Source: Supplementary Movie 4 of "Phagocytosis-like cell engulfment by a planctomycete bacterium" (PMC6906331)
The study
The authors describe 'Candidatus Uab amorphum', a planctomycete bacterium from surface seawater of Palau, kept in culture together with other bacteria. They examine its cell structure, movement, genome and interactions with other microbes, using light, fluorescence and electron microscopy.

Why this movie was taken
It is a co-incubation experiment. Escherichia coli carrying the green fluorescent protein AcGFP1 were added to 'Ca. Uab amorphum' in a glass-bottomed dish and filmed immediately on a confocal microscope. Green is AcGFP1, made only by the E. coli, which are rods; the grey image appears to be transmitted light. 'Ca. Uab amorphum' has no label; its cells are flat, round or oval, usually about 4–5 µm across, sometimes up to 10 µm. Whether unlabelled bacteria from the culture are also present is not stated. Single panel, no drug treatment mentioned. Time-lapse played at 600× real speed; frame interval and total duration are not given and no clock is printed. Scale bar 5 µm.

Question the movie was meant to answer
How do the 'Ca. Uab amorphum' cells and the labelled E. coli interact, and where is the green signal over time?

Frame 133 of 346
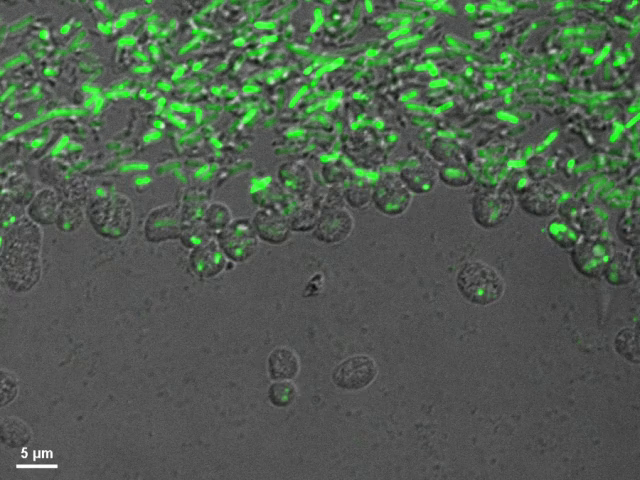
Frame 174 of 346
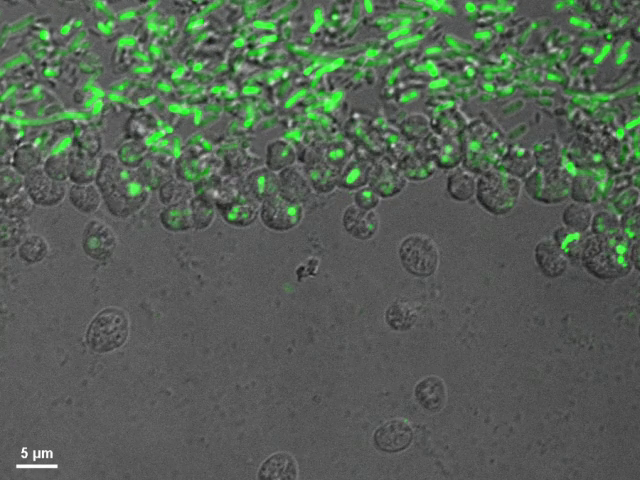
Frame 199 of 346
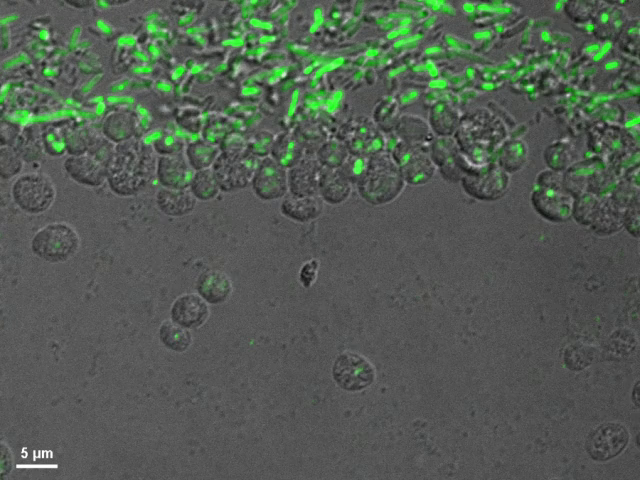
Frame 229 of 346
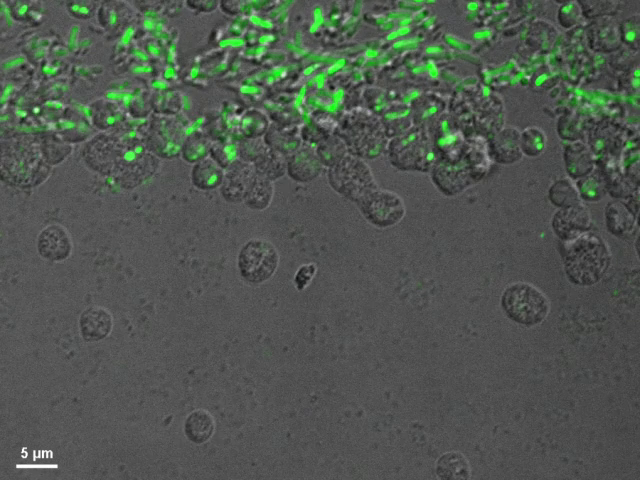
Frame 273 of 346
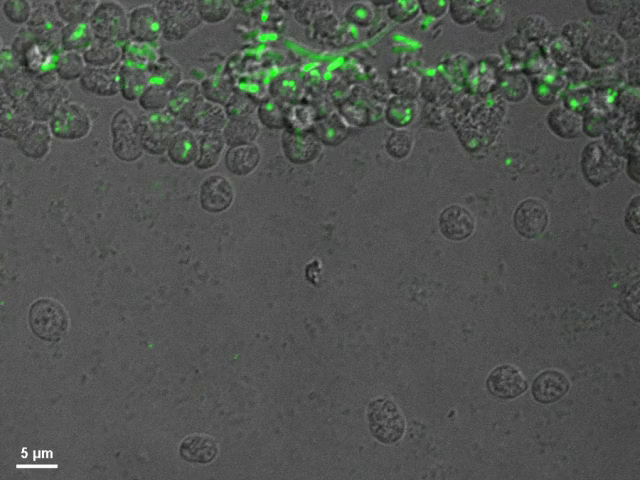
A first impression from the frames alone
A bacterium appears to engulf whole E. coli, a phagocytosis-like act. Frames: bright rods lie outside a planctomycete margin, then inside the same outline, then well inside as rounded bodies. Loaded cells also sit or crawl clear of the bank (frames 20, 133, 148, 188, 306-317, 336), which makes chance overlap unlikely. Established: whole-cell engulfment is a eukaryotic trait and a stiff bacterial envelope normally prevents it. Inference: the envelope deforms around prey and seals. Transmitted light plus one optical plane cannot prove a closed compartment, or exclude a deep pocket still open to the outside.

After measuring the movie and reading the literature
A bacterium swallows whole E. coli cells
Frame by frame, green E. coli rods pass from outside a larger bacterium to inside its outline, round up, break into small balls and fade, which is exactly the result the source paper announces and illustrates.

The first reader saw a bacterium taking in whole E. coli. That is there, and it is the source paper's headline. What the movie cannot test is a closed compartment: it has one plane and no membrane dye.

In the left part of the front a broad 'Ca. Uab amorphum' cell faces the E. coli bank. The event occupies frames 214-236. I followed two rods across its margin. The first arrives at frame 215, 2.6 µm long with aspect ratio 3, and lies inside the outline by 217-219 with its shape intact. The second follows at about 219-220. Both round up between 223 and 225 (aspect 1.1-1.3), then appear as several globules, and no bright object remains at 237. Rounding belongs to the inside: over matching 10-frame windows, 0 of 90 elongated rods in the untouched bank became round, though 13 were lost to the matcher and some rods recur between windows.

Chance overlap is a poor explanation. A lone cell far from the bank has a rod projecting at frame 302, holds it inside at 304 and carries globules until 322; its first contact was not seen. Other loaded cells sit in the clear area at 334-337. Bleaching is unlikely as the main cause of fading, since the bank and an extracellular speck keep most of their signal, though both fluctuate or decline somewhat. Digestion as the cause is not tested by the movie. Movie 2 shows one uptake in transmitted light; sampled frames of the yeast movie show none.

The interpretation is supported because the paper supplies the missing evidence: invagination around prey, two-membrane vacuoles, some with a duct outside and one serially sectioned without. The first reader's open-pocket caveat is therefore also in print.

The paper describes rods separating into globules that disappear without diffusing and prints the sequence in Fig. 1j-o. A 2024 study reports engulfment in the same and a second strain. The finding adds nothing new.

One detail may be unreported. In the same cell a fading green body seems to pass from inside (225-226) through the prey-free margin (227) to the outside (228-229), resembling egestion. It is one event; specks already lay nearby, and the patch moves with the margin and merges with one of them, so material stuck under the cell is not excluded. It is a lead only.

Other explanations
1. Rods above or below a flat cell (about 2%). For: single plane. Against: green travels with an isolated cell, rods round only after crossing the outline, 0 of 90 bank rods round, and TEM shows prey inside.
2. Deep pocket still open outside (a stage of engulfment, not an alternative to it; cannot be excluded for any vacuole in this movie). For: ducts in Supplementary Fig. 8a,b. Against as the permanent state: duct-free serial sections 8c-k.
3. Bleaching or defocus as main cause of the green loss (under 5% for bleaching). For: slight bank decline and a dipping speck, one-frame loss at 236-237. Against: both keep most of their signal, while green in predators vanishes within tens of frames.
4. Predator is a contaminating amoeba (under 2%). Against: FISH and genome in the source, resequencing in PMC11481906.

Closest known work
PMC6906331 (opened): the source; same organism, movie and claim, with more evidence. Nothing in the first reader's finding is left as new.
PMC11481906 (opened): re-study of 'Ca. U. amorphum' and a second strain, 'Ca. U. helgolandensis'. Same: phagocytosis-like uptake, and accumulations of cells grazing in circles around cleared areas. Differs: second strain and division; the text retrieved does not discuss labelled prey or expelled remnants (its supplements were not available).
PMC11032199 (abstract only): genomics; calls 'Ca. U. amorphum' the only known prokaryote that engulfs other bacterial cells.

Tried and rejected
Bleaching as main cause of green loss: disfavoured, with the declines reported above. Spontaneous rounding of E. coli: rejected, 0 of 90 bank rods. Duplicate frames: none. Counting free green specks to measure egestion: abandoned, the detector also picks up transient and in-cell signal. Frame interval: not measured, so durations are in frames. Literature searches for egestion by predatory planctomycetes: nothing on point.

